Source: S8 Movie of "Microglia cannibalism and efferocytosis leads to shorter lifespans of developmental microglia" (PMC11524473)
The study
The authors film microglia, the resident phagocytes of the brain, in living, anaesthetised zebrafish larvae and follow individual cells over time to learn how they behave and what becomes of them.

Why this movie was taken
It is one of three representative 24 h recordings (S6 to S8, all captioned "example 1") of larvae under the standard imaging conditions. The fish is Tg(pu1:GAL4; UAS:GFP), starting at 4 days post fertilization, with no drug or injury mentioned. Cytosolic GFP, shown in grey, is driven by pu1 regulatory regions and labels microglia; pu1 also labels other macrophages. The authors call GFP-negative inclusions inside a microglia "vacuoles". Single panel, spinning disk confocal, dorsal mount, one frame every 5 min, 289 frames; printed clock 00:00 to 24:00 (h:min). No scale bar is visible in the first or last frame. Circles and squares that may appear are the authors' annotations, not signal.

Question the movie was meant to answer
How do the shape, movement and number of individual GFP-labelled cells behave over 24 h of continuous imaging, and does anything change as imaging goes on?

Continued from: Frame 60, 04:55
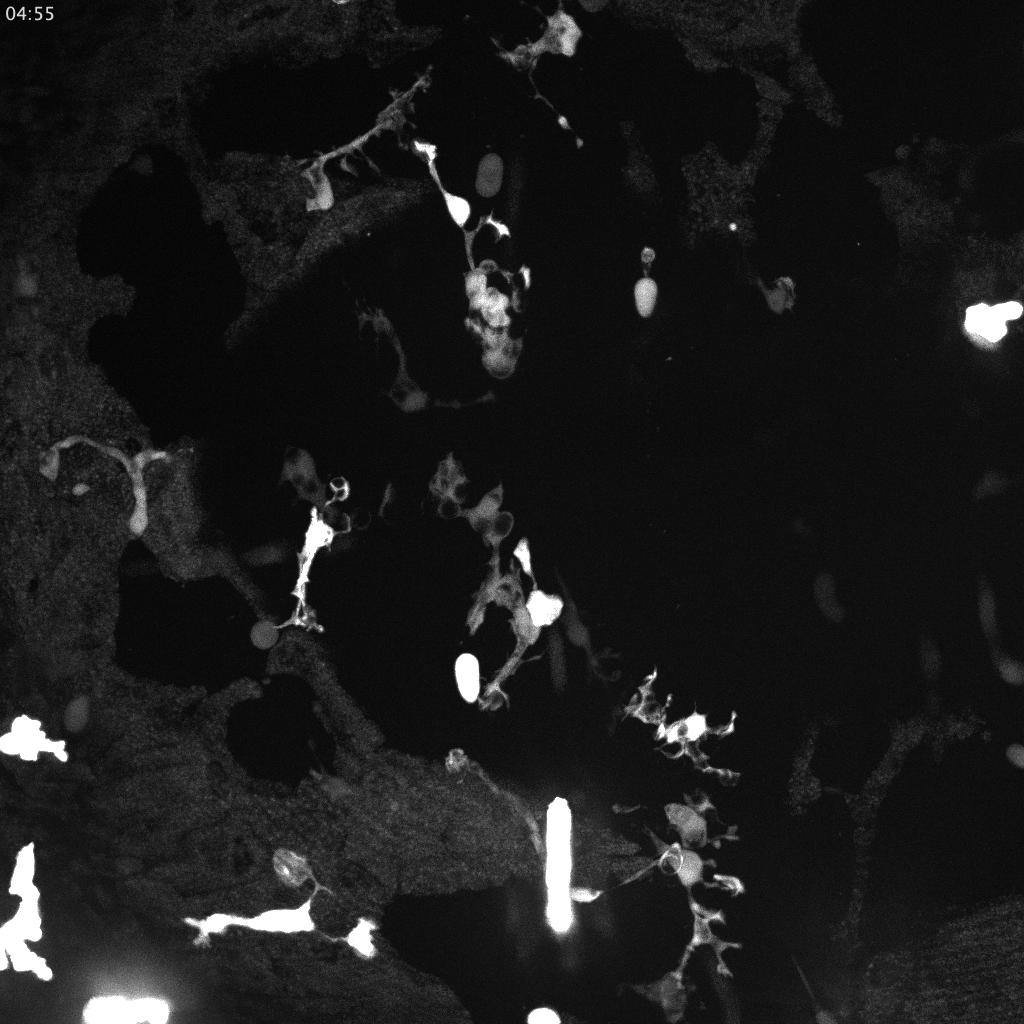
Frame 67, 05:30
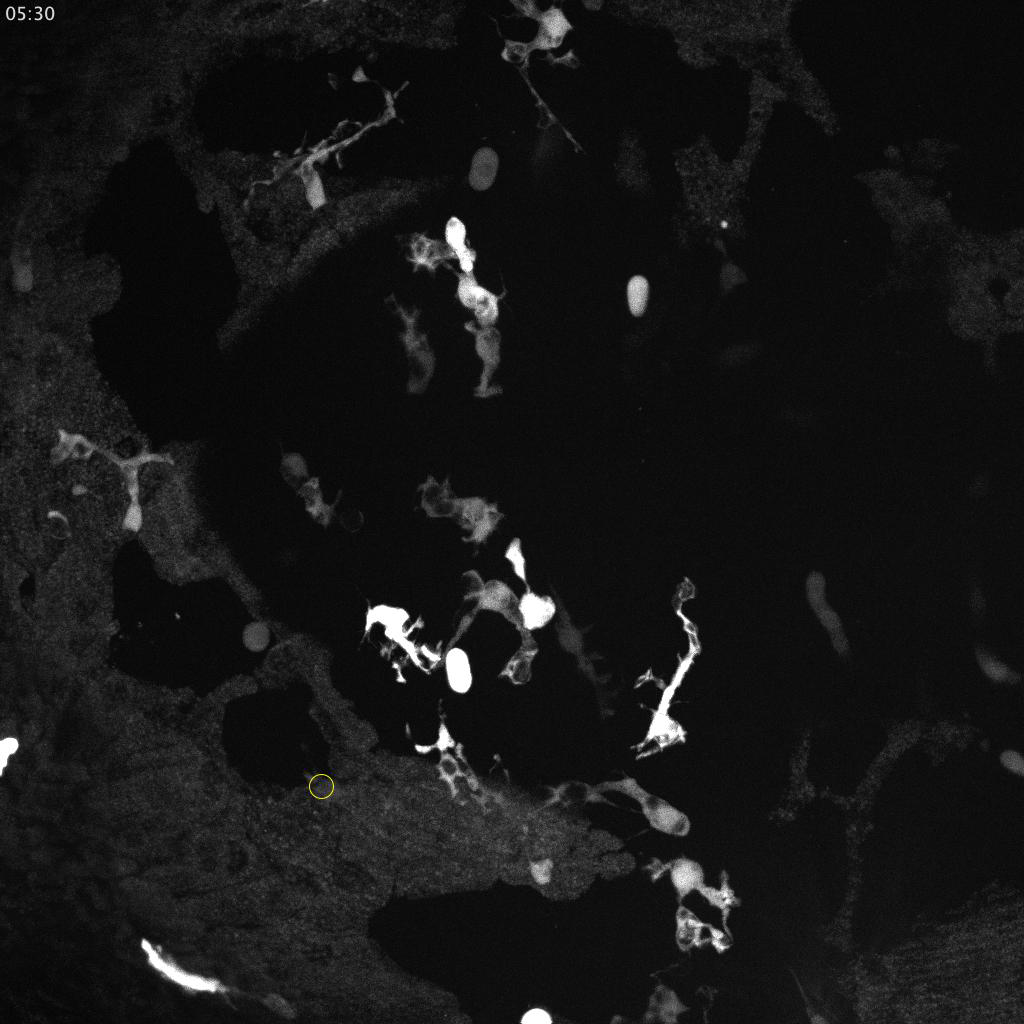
The bright left-hand microglia turns a brief search into relocation. It withdraws its tuft from the faint rounded body by 05:05, sends a long branch the opposite way by 05:10, and by 05:20 has moved its soma several widths toward the midline. This supports the extend-then-pull model, probably branch anchorage followed by actomyosin contraction. The rounded body remains, so contact did not lead to visible removal.

The right-hand star polarises, replacing short arms with one long, loop-tipped branch, while its neighbour below stretches and sends a branch toward the midline. The vacuolated cluster near the midline opens into a chain of smoother bodies. Digestion, redistribution or focus could account for the less distinct vacuoles.

The thick cells mostly leave the field, and the large rod is gone by 05:20, fitting a leukocyte that lodged temporarily. The oval loses its ring while staying unchanged, weakening my suggestion that it was a living cell. The small far-right cell fades, but death cannot be distinguished from a focal shift.

The authors' circle encloses a dim cell body at the edge of the lower-left tissue, with two finger-like projections that have barely moved since 04:45; in the companion recordings such a circle precedes a death. I see no clear division.

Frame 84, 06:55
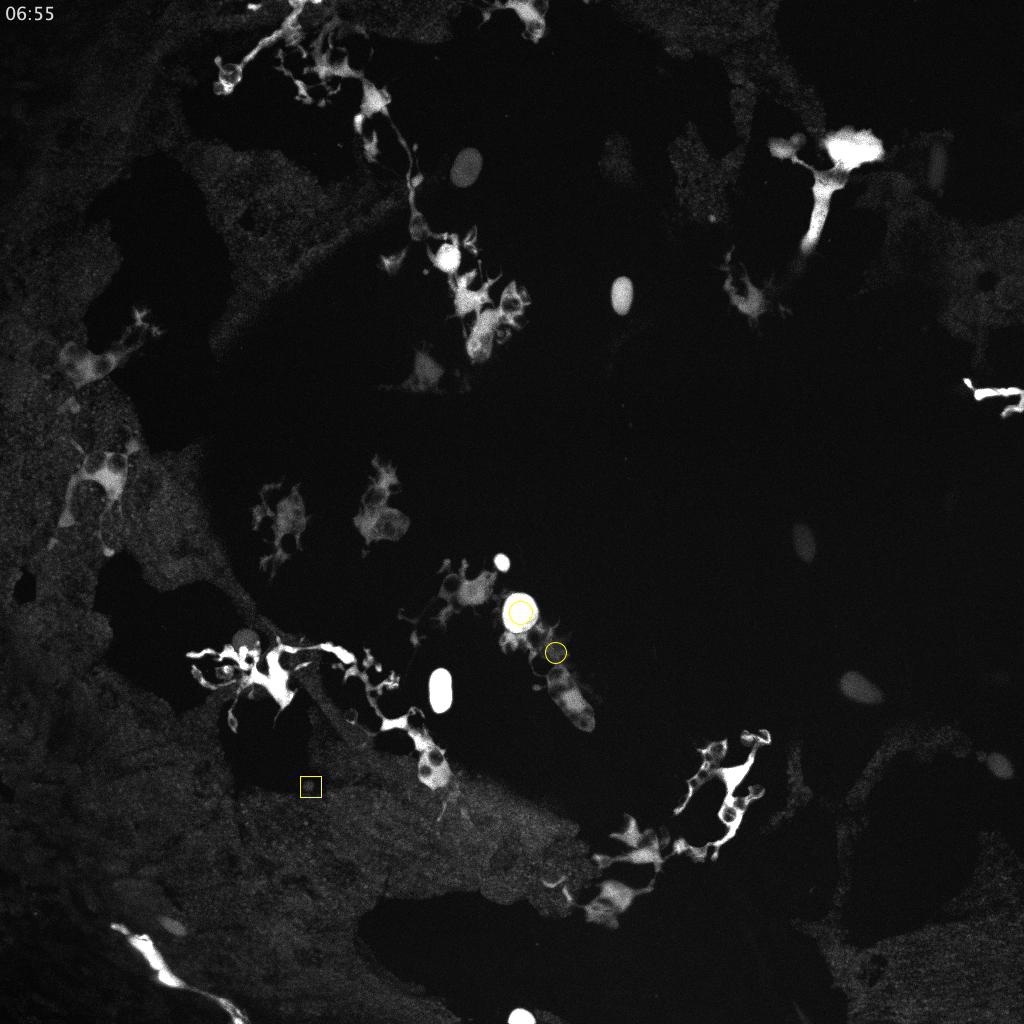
The population gains a microglia by division. The vacuole-rich lower right cell retracts its branches by 05:45, is a sphere by 05:55-06:00, turns lobed at 06:45, and by 06:50 two similarly bright bodies lie where it was, both branching as they separate at 06:55. Mitotic rounding, cleavage and respreading explain this; a neighbour arriving between frames is unlikely.

Cells are also being lost. The dim circled cell at the lower-left tissue edge pulls in its projections, becomes a small sphere by 06:35 and fades by 07:00; the authors' marker turns to a square, their sign of death, at 06:20. A second circle marks a dim cell beside the very bright central one, frozen in shape for over an hour while its neighbours remodel, so probably dead or failing. The divided cell's vacuolated neighbour crawls up over it by 06:45. The bright central cell, also circled, has rounded into a smooth sphere, its former tail now a separate fragment, which fits early death.

The far-right cell reopens its arbor by 06:15, so it was not declining. The bright left-hand microglia returns to the faint rounded body without removing it. The bright right-hand cell shortens its long branch, relocates and reopens a vacuole-bearing arbor, again showing reversible polarisation.

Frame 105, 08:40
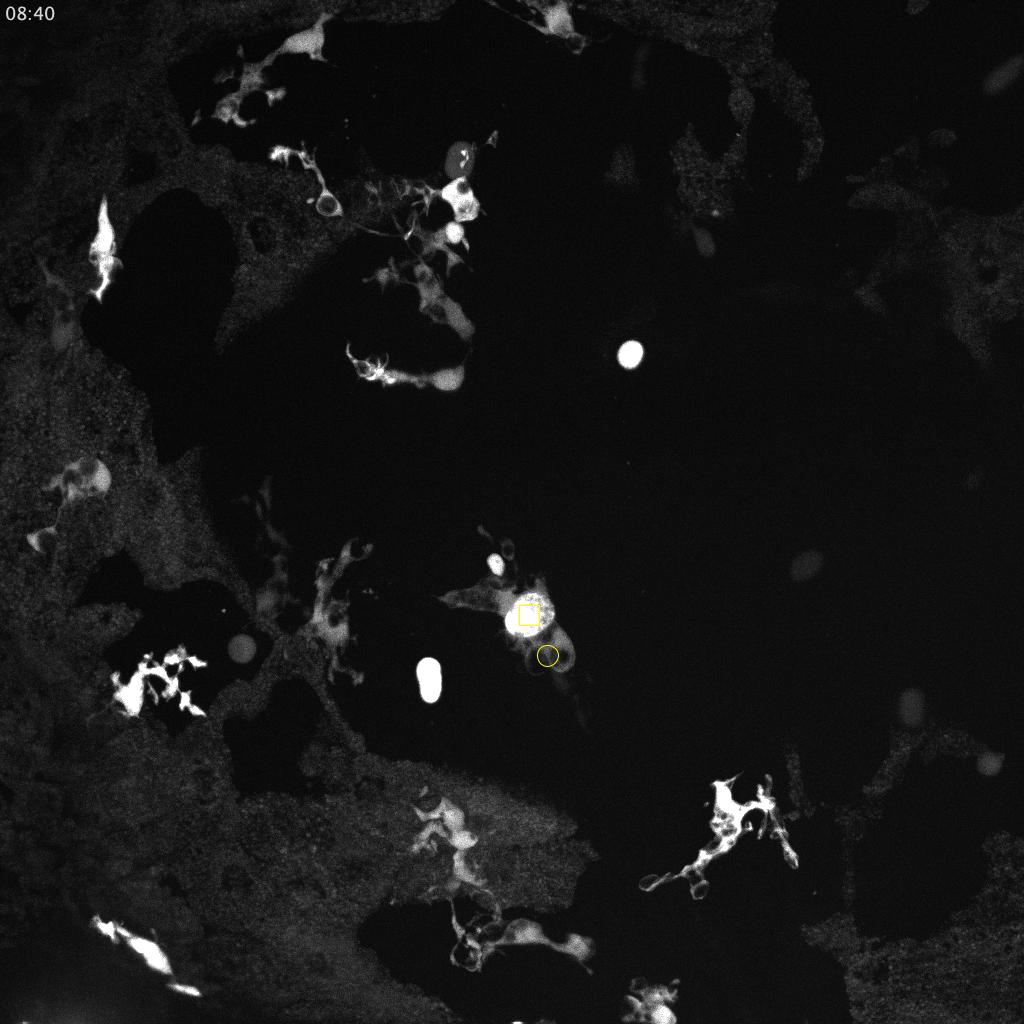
The very bright central cell is dying. It stays a smooth sphere until about 08:05, swelling slightly, turns mottled by 08:20, and by 08:40 has a speckled lobe beside its brighter mass. Going from persistent rounding to granular fragmentation fits death rather than mitotic arrest, and the authors' marker for this cell turned from circle to square, their sign of death, at 07:05. Two microglia flank it. The left one withdraws its vacuole-studded arm to press close by 08:40; the right one has crawled over the dim, immobile cell that the authors still circle, so that cell's fate is hidden beneath it. Both may be scavenging, but no uptake is visible yet.

The two daughters from the 06:50 division separate and survive. They move toward the vacuolated lower microglia, where contacts blur identities. That microglia's large vacuoles become indistinct by 07:50, through digestion, fragmentation or focus.

The bright left-hand microglia leaves the faint rounded body by 07:30 and reopens its arbor nearby without removing it. The bright right-hand cell stays in place but remodels, gaining ring-tipped branches, probably phagocytic cups. A bright forked cell crosses the lower left by 07:50, fitting a migratory pu1-positive cell rather than a new microglia.

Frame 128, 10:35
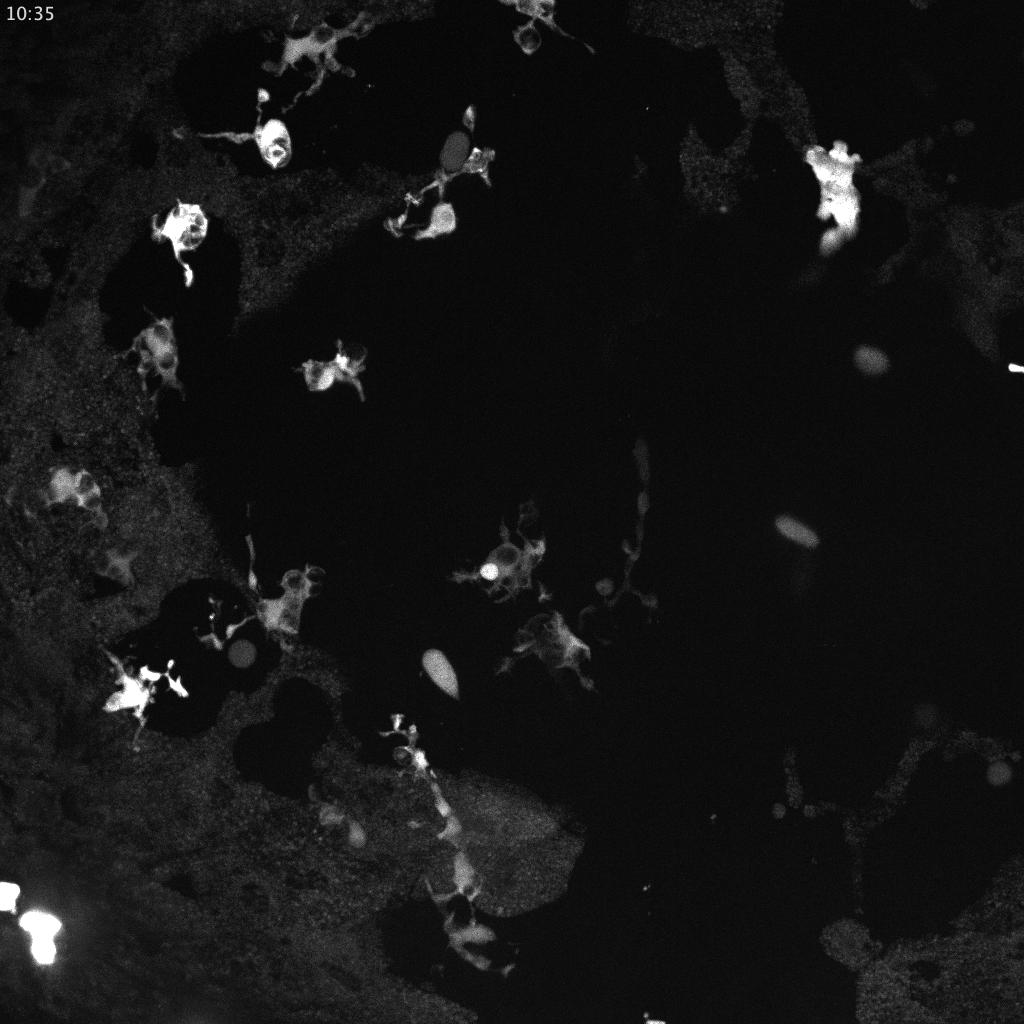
The very bright central cell is dead and one microglia has very probably eaten it. Its speckling spreads by 09:00; by 09:15 the mass lies within the outline of the microglia on its right, and from 09:30 to 09:55 it dims to a grey sphere bounded by that cell's GFP. By 10:15 the same microglia carries one very large GFP-rimmed vacuole where the corpse was. Quenching of GFP in an acidifying phagosome could explain the fading, though leakage cannot be excluded. The authors mark one more death here at 09:10, the dim immobile cell, but it is hidden under this microglia. The left-hand microglia separates and rebranches; the old tail fragment persists against it.

The bright right-hand microglia streamlines by 09:20, travels down toward the field edge and has almost left by 10:35, a loss from the count that is not death.

In the upper group, one cell becomes dumbbell-shaped by 09:40, then draws its mass back into one vacuole-bearing body, arguing against division. Its dimmer neighbour migrates outward. The bright smooth oval slides away at 09:30-09:40 and a dimmer one lodges in its place, fitting blood cells arrested in a vessel. A bright thick cell appears at upper right, probably an incoming leukocyte. The faint rounded body remains.

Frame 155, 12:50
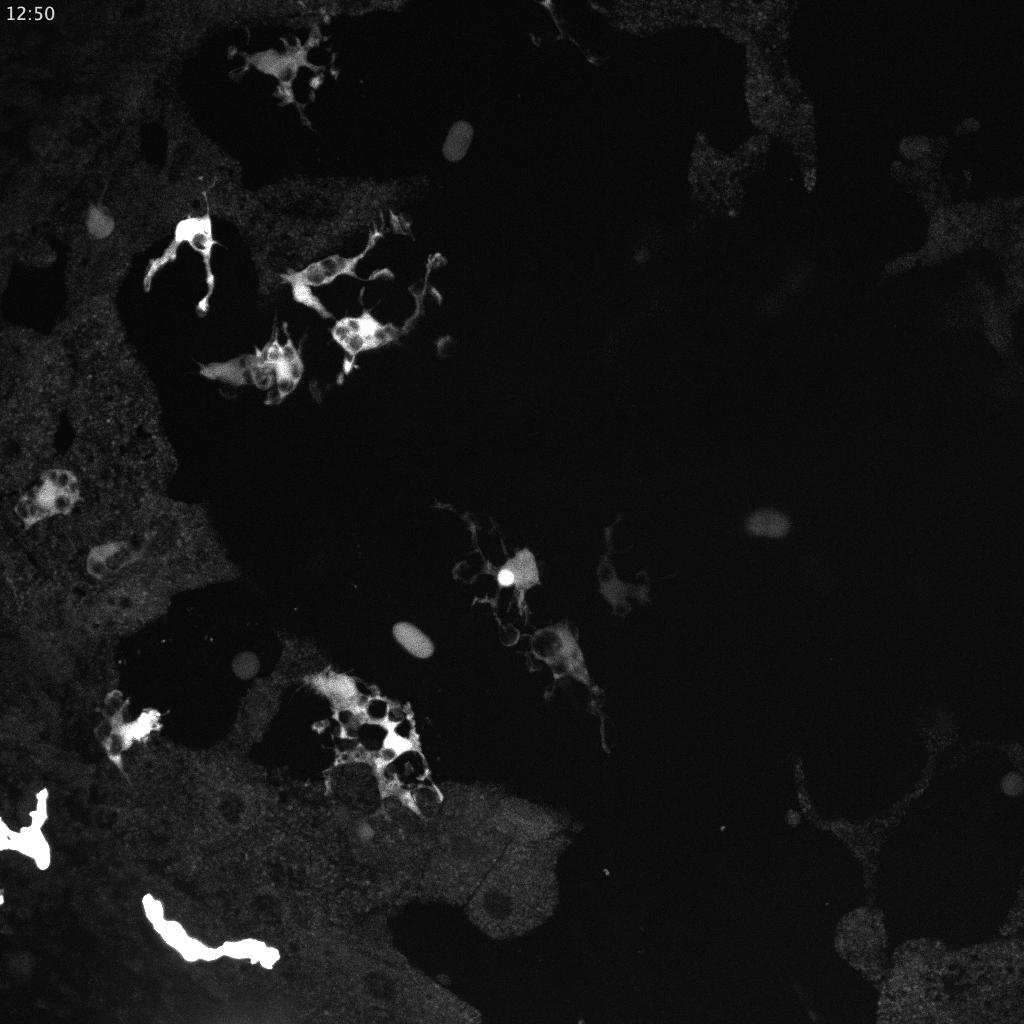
The microglia are gathering into groups, and their vacuole load rises there. On the lower left, a vacuolated cell passes the faint rounded body by 11:20 and reaches the bright lower microglia, which has drawn in its long chain. By 12:05 small GFP-rimmed vacuoles stud both, and by 12:50 large vacuoles leave only thin cytoplasmic bridges in places. Shared chemotaxis to dying neurons, uptake and phagosome fusion would fit, but no cargo is seen entering. Further up, several cells converge; two become densely vacuolated by 12:50, though contacts blur identities.

The microglia that took in the corpse stays alive and branched, still carrying one large vacuole about two thirds as wide as the corpse was, as expected of a slowly digested phagosome. The corpse's tail fragment stays put while the upper microglia shifts off it by 11:40 and later returns, so it has been touched, not engulfed.

The bright left-hand microglia fans out branches near the faint rounded body until 11:40, then streamlines and withdraws by 12:05, again leaving it behind. A far-left cell pulls in its processes and is round from 12:25.

The thick upper-right cell leaves by 11:00, supporting leukocyte transit. I see no clear division or death.

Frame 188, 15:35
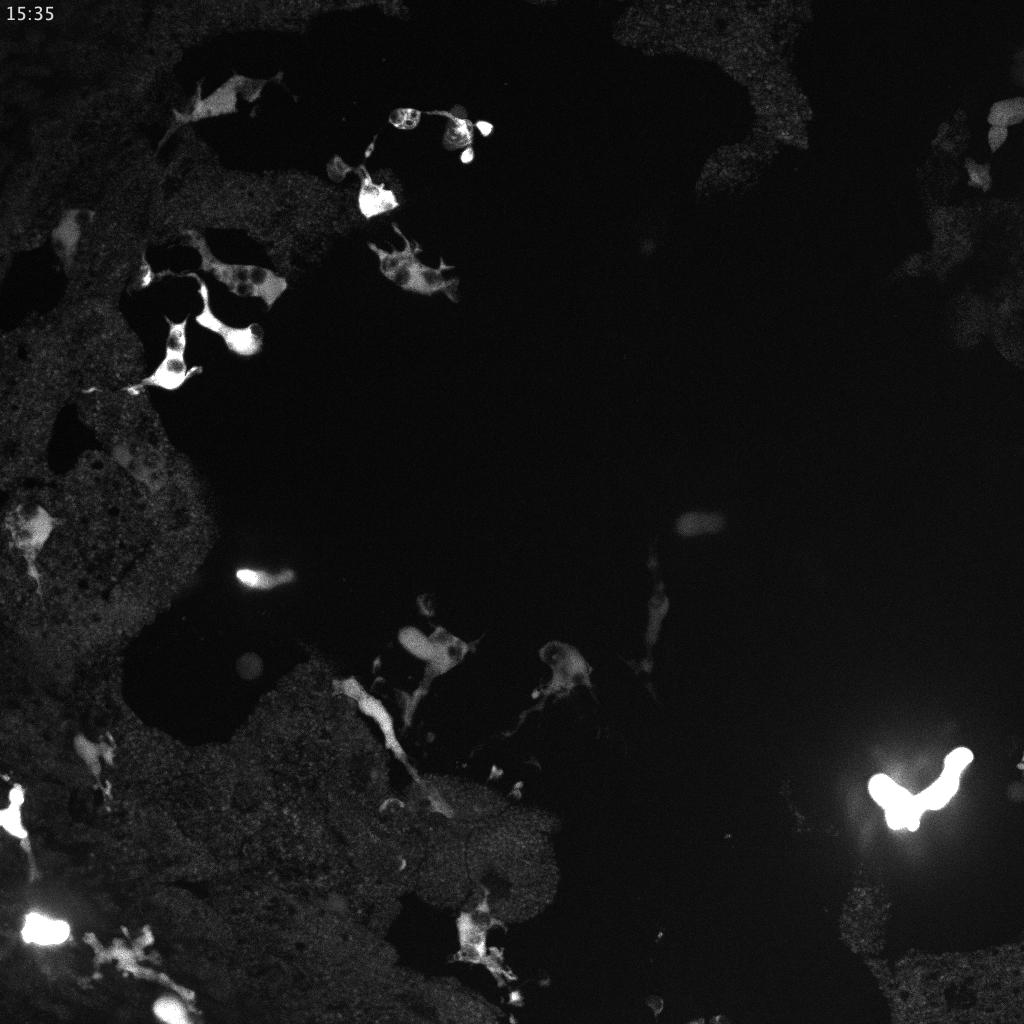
The microglial groups are dispersing, so the gathering was reversible. On the lower left, the large holes are gone by 13:20, and one cell streamlines, leaves by 13:45 and travels down into the next brain region, while its partner becomes a smooth spindle by 15:35. Loss within 30 min is fast for digestion, so some of the "large vacuoles" I described were probably spaces between interlaced branches.

Further up, the overlapping mass separates into a brighter and a dimmer microglia. Another cell apparently jumps several soma widths along a thin branch between 13:45 and 14:10, again fitting extend-then-pull migration. The bright left-hand microglia shows several vacuoles by 14:40, suggesting more cargo, though uptake is unseen. A chain of vacuoles above them becomes beaded by 15:35; it could be a loaded arm, a separate cell or early fragmentation.

The dead cell's tail fragment disappears by 13:20 after lying against a microglia, so clearance is plausible. A very bright lobed cell arrives on the lower right after 15:10, fitting leukocyte migration. I see no clear division or death.

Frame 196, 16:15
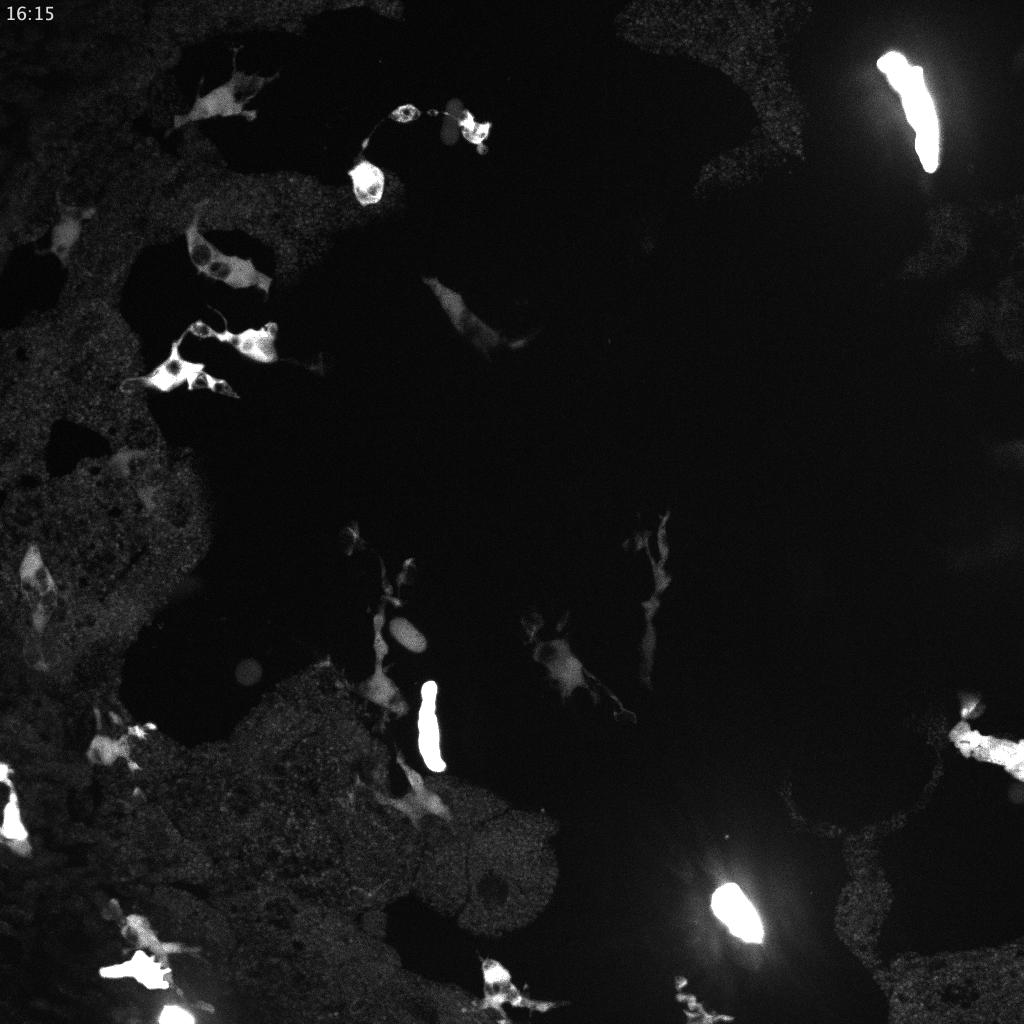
The bright thick cells are trafficking through faster than the microglia move. One beside the lower group crawls in over about 20 min, lengthens into a smooth rod and stays put from 15:55, which supports a leukocyte arresting or confined in a vessel. Others on the right change place and form within 5 min, so several are present and identities are lost. A ragged one enters from the right edge.

The microglia remodel more locally. In the upper-left pair, the smooth cell withdraws its long branch and rebuilds a branched, vacuole-bearing body by 16:15, as its partner sprouts GFP-rimmed loops. Their dimmer neighbour streamlines, its vacuoles indistinct by 16:10; redistribution or focus is likelier than rapid digestion. The lower spindle gathers its soma at one end and branches.

Above them, one body rounds up, yet a thin beaded thread to the vacuole-rich masses is visible at 16:15. Arm retraction or early fragmentation remains possible. I see no clear division or death, and the faint rounded body remains.

